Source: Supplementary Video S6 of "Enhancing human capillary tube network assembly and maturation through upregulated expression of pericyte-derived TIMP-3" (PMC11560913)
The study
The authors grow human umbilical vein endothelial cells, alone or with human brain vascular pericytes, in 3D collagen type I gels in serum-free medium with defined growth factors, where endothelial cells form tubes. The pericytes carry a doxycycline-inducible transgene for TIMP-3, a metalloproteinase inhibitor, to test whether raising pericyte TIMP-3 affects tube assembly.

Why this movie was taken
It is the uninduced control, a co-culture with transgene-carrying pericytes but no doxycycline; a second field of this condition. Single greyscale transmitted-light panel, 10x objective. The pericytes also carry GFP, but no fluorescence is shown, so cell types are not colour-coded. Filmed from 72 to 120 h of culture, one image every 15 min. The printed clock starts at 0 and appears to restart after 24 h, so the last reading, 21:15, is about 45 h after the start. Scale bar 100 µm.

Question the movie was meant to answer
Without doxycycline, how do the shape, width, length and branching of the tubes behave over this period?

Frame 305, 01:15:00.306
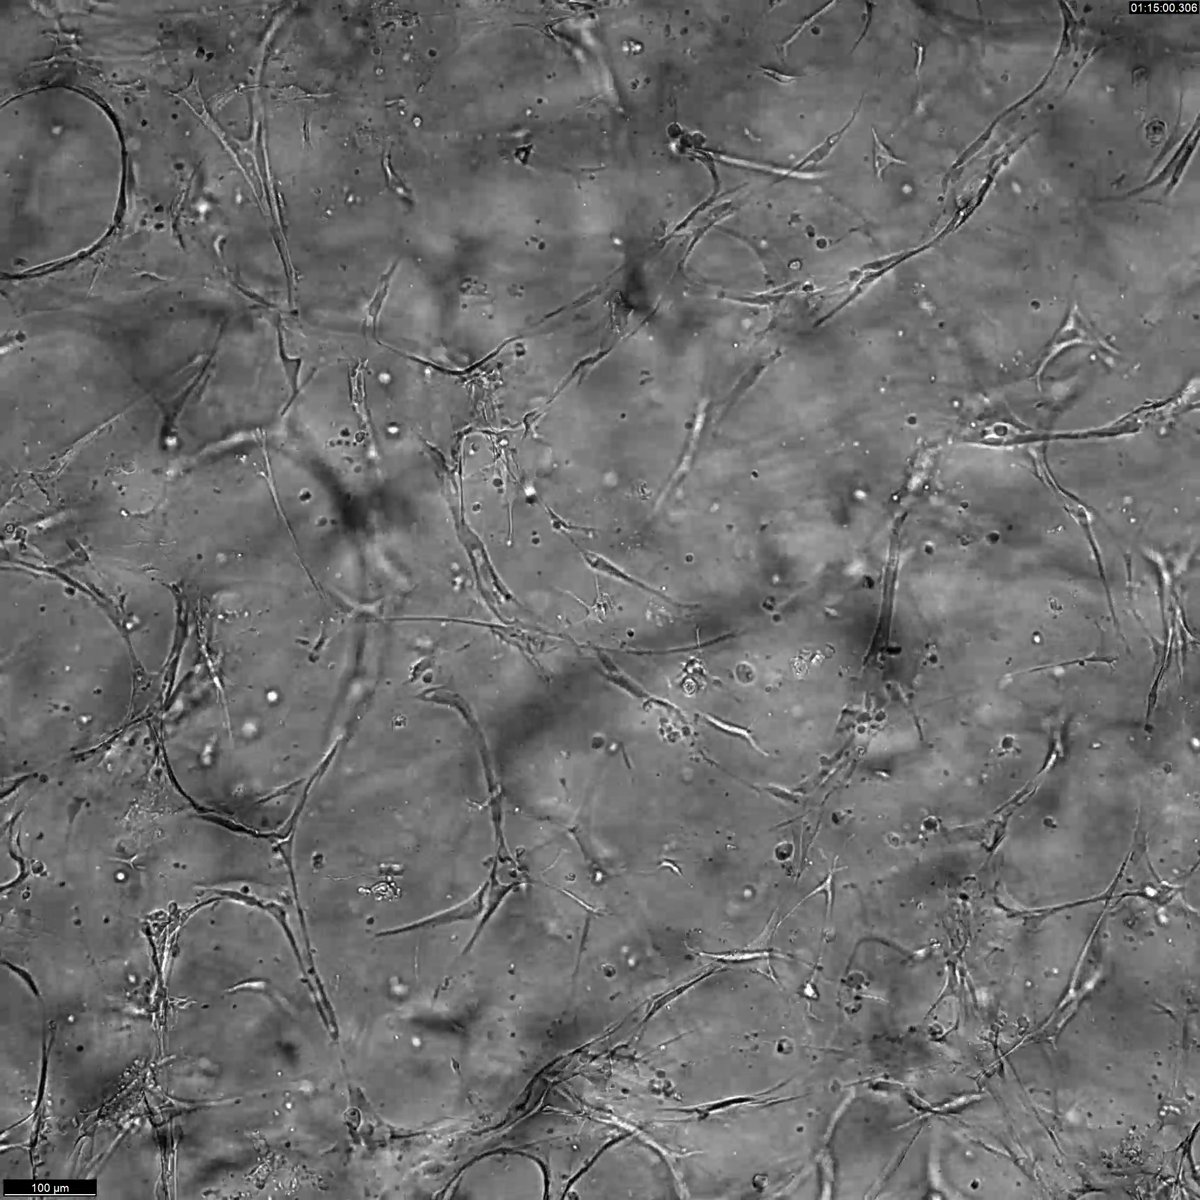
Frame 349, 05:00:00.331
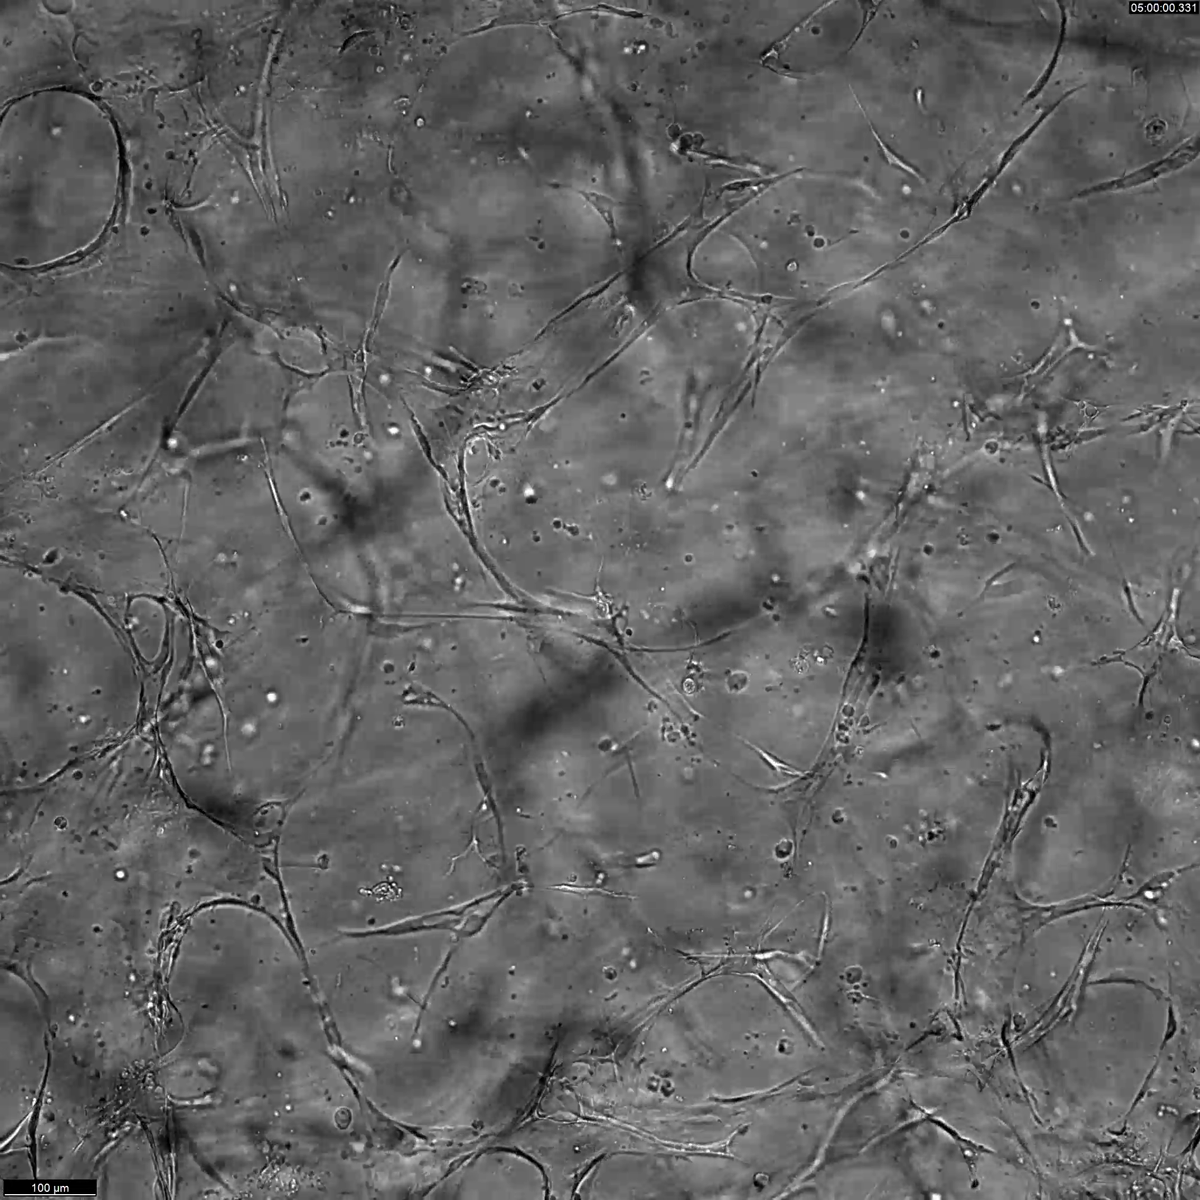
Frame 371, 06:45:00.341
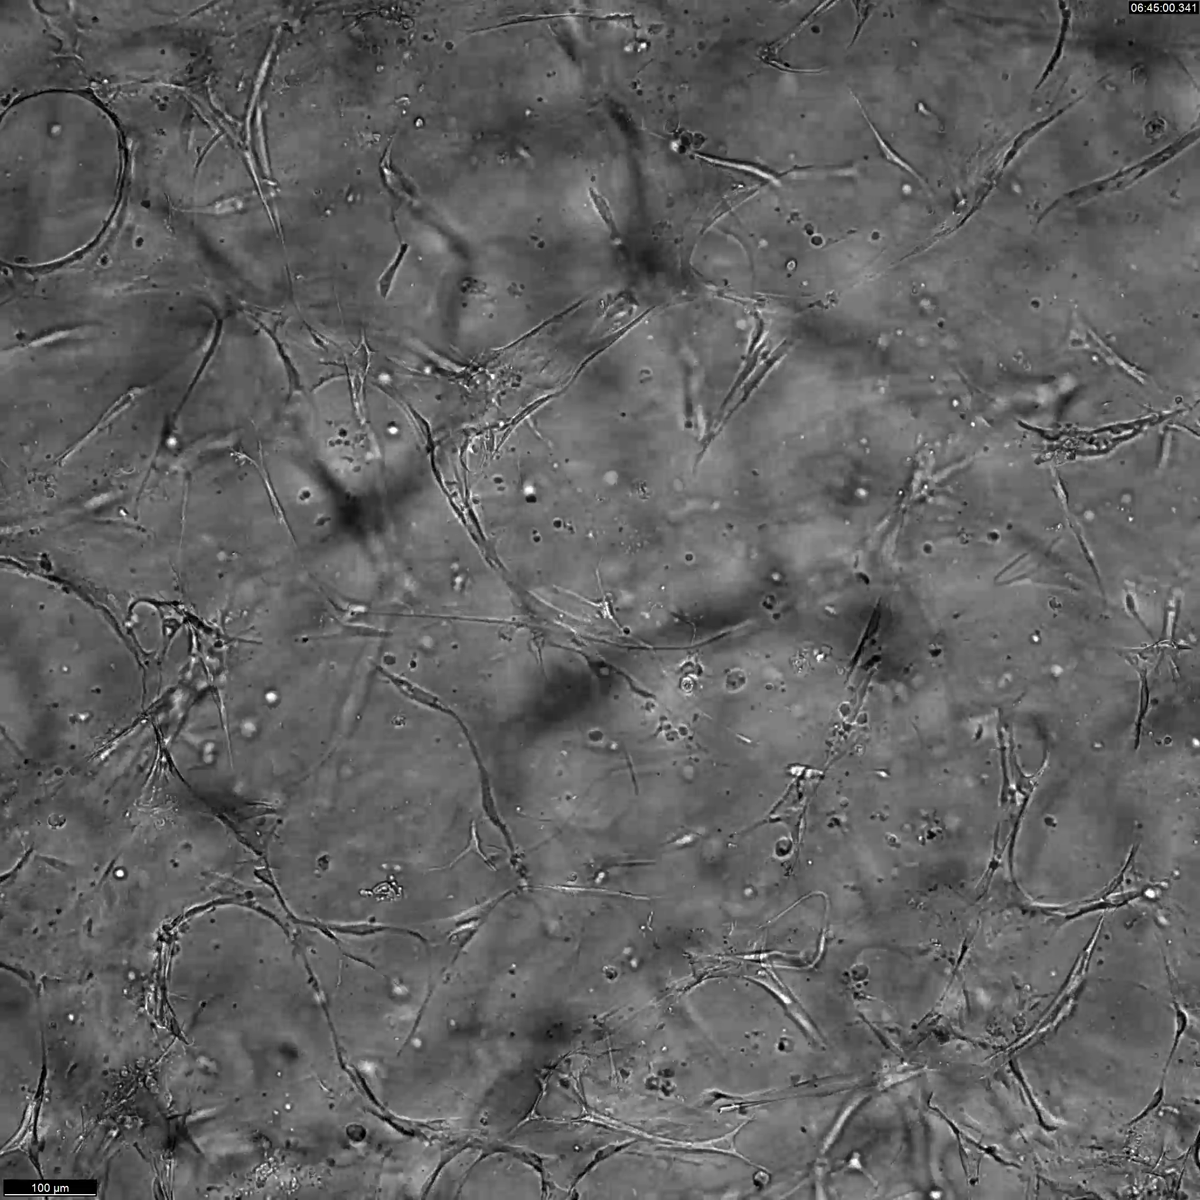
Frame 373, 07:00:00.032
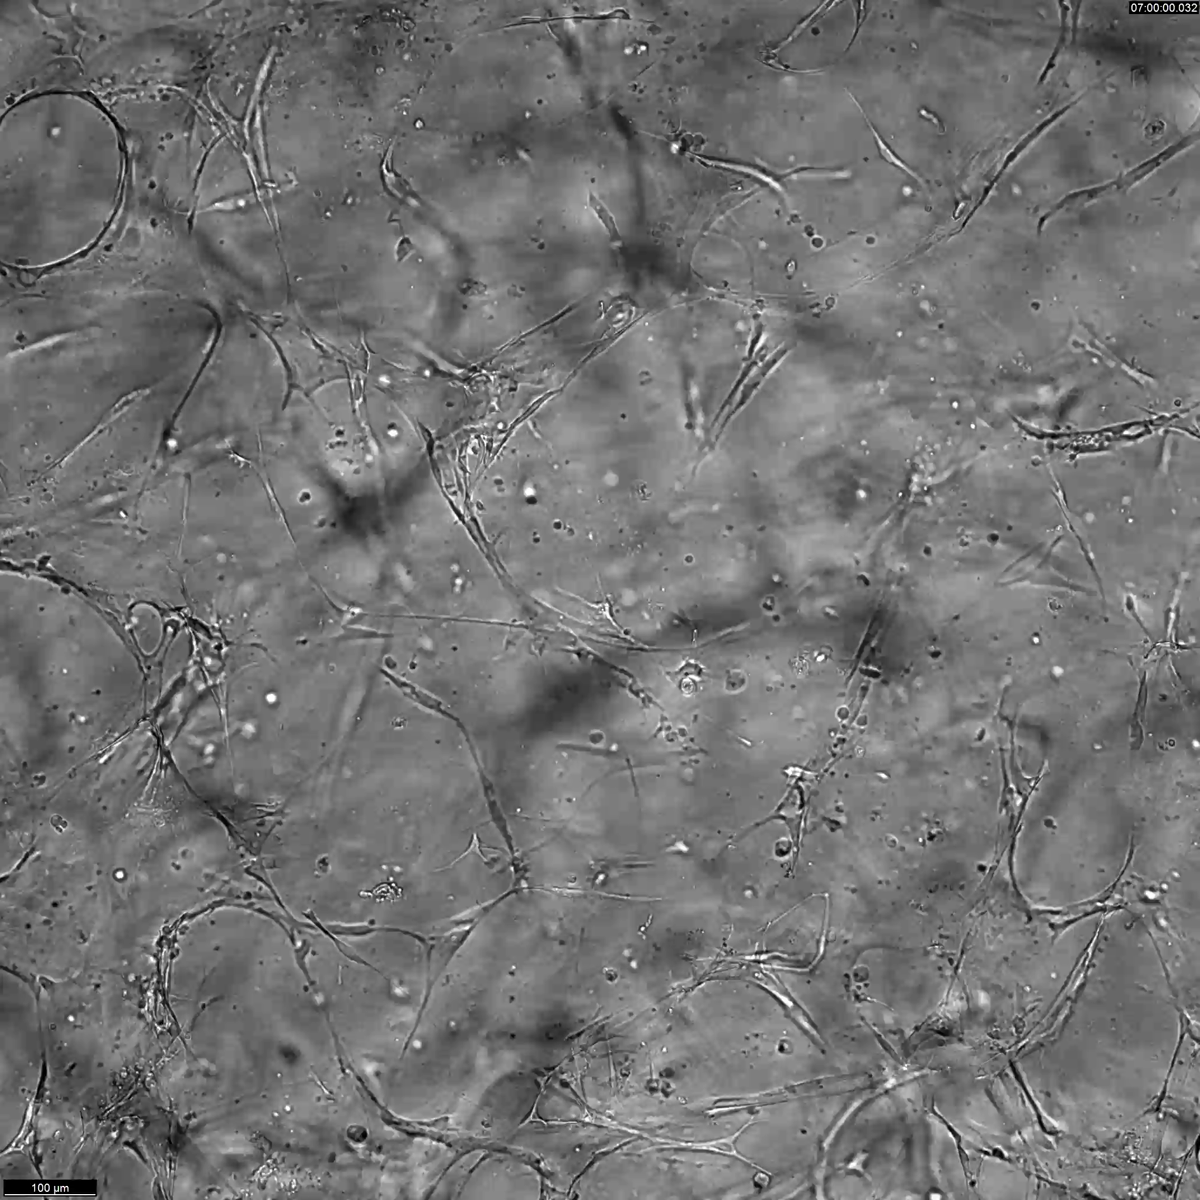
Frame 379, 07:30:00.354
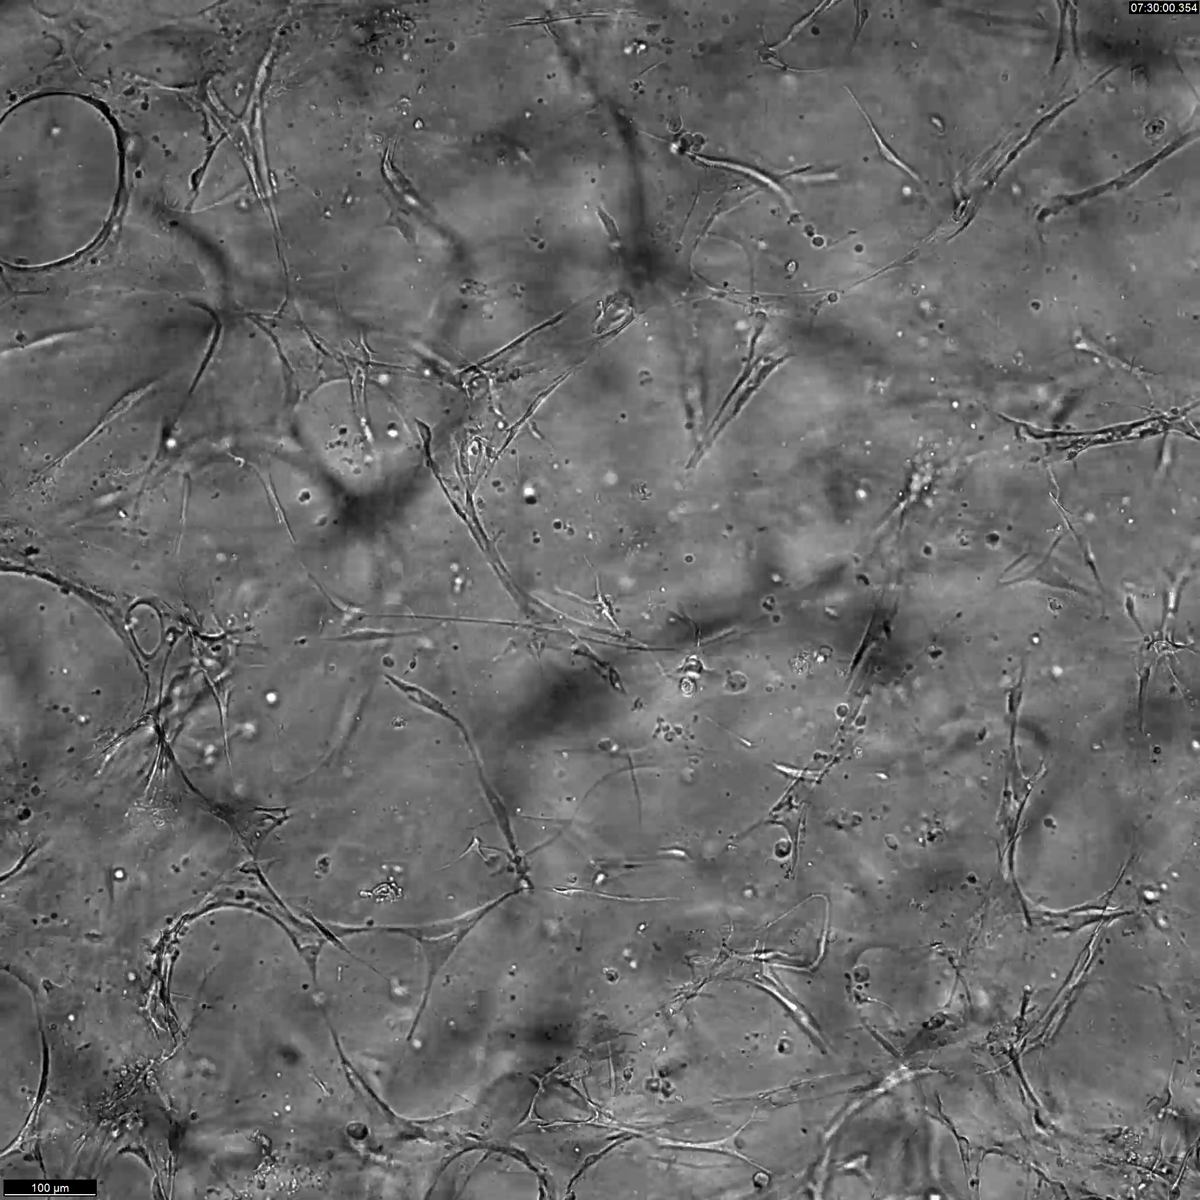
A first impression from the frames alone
Spindle cells use the same short diagonal track for about 22 h, and one appears to reverse along it. Seen: a refractile spindle slides down and right along one diagonal line from about frame 280 to 358. Slender arms lie on nearly the same line at frames 403-436. From 451 to 497 a spindle on this line shifts back up-left by a few tens of µm, then by 529-545 it lengthens and moves down-right again. The slope and position match the earlier passage although the surrounding cords have been replaced. The notes report only the last forward move. Inference: a persistent track, such as a proteolysed tunnel, aligned collagen or leftover basement membrane, confines cells to one axis and permits shuttling. Because the track outlives the cord, it would be a physical memory of the network. Whether one cell or several use it is not resolved.

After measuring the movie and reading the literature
One cell shuttles along the same gel path
In a 3D collagen culture, one spindle cell lacking the pericyte label (probably a blood-vessel lining cell) slid about 90 µm across a gap in the network, came back along nearly the same line some hours later, and slid out again; what held it to that line was not seen.

Endothelial cells in collagen gels carve spaces as they form tubes, and those spaces can later be re-entered. Does a spindle cell in this control co-culture really reuse one short line, and is that line a remnant of an older cord?

What decides the mechanism could not be tested: collagen and basement membrane were not imaged here. The one test available, looking for a visible track in the vacated stretch, came out negative.

The motion itself is real, in 1 cell and 1 of 4 independent fields. Every unique image was examined from frame 242; static debris moves no more than one pixel. A bright spindle travels from 21 to 114 µm along the line in 5 h and parks against the right-hand cord. It later puts an arm back along the line, withdraws from 121 to 17 µm in 4.75 h, then travels out again from 26 to 110 µm in just over 2 h. Both ends of the cell move on each trip. The return and the last trip overlap closely (rms 2.9 µm); the first trip runs about 4 µm to one side on average, with gaps up to 11-12 µm, so 'same track' holds only to about one cell width.

The 'memory of the old network' reading fails. For about the first 21 h the line held no in-focus cord or cell; the old cord lay to one side. Nor was it in use for all 22 h. The cleanest hint of a lasting path is the lower third, without a visible body or arm for about 5 h and then re-entered.

Video9 is the same field with the pericyte label. The spindle shows no green (6 of 6 images) while another free spindle in that field does (5 of 5). It is therefore probably endothelial, though no endothelial marker was imaged.

Generality is weak. No other field gave a second clear case. A parallel-line control found re-entry after 3 h more frequent on the line than beside it in three co-culture fields (0.30 vs 0.12, 0.23 vs 0.06, 0.46 vs 0.12) but not significantly in the endothelial-only field (0.23 vs 0.16). Flickering cords can inflate all of these.

The paper's text and viewed figures report only endpoint tube measures. The same laboratory's review describes guidance tunnels in which cells later move without MT1-MMP. What is left as new is one timed example of a single cell re-running a line. A tunnel, aligned fibres or an unseen thread would each fit.

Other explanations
1. The cell follows its own arm or an invisible retraction thread anchored at both ends, with no lasting change in the collagen; about 0.3. For: the arm lies on the line from frame 398, before the body returns at 437; a bead stays near 75 px after frame 476. Against: no thread is seen across the lower third at 464-512; a finer thread cannot be excluded.
2. Collagen aligned by tension between the two junctions, not made by this cell; about 0.15. For: the line joins two nodes, roughly parallel to the old cord. Not testable in brightfield.
3. Leftover basement membrane of the old diagonal cord; under 0.05. Against: the old cord lay about 20-40 px to one side for the first 22 h. An out-of-focus occupant is not excluded.
4. Several cells taking turns (separate question of identity); about 0.2 that the returning body is a different cell. For: the body is tangled with the cord at frames 365-395. Against: a bright body is continuously present at 105-130 px and the arm grows from it.
5. Pericyte shuttling; under 0.1. Against: no GFP, with a comparable spindle that is clearly green. A silent pericyte is possible. Green beside the parent cell at 242-300 lies along its upper part and may be a neighbouring pericyte process.
6. Drift, focus or splice artefact; under 0.02.

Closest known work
PMC9441561 (passages opened), nearest: a review of this culture system. Endothelial cells create 'vascular guidance tunnels', matrix-free spaces made by MT1-MMP, after which cells and tubes 'can migrate and remodel in an MT1-MMP-independent manner', and pericytes move in the tunnel spaces (citing Stratman 2009a,b, not found in the search and not opened). Same: self-made space in collagen reused for motility. Left as new: a lone GFP-negative cell reversing and re-running one line, with timing; 1 cell.
PMC9110550 (passages opened): tumour cells in laser-cut collagen microtracks; passage leaves persistent widening of narrow tracks. Different: premade tracks, tumour cells, no reuse in the passages read.
PMC10980809, PMC4589685 (search results only): interfaces or fibre alignment guide 3D migration. PMC6863948 (search result only): revascularisation favours new sprouts over abandoned vessel reuse, in vivo.

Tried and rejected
Checks returned no output (probably out of time); redone as 9, 20 and 46. The first segmentation jumped to neighbouring objects and was not used; corridor-limited versions (14, 39) were. The visible-track test failed against its positive control. A faint trailing line at 22-45 px, frames 314-338 (peak 5.8, background sd 1.6), may be a tail and was not counted as a track. Tracker 'reversal' counts (15, 21, 18, 18) were rejected as an event rate: of 10 top candidates viewed in other movies, 9 were standing cords or out-of-focus cells and one, Video5 frames 8-131, was a free spindle rocking about 50 µm. The re-entry test uses a parallel-line control but does not separate free cells from flickering cords.

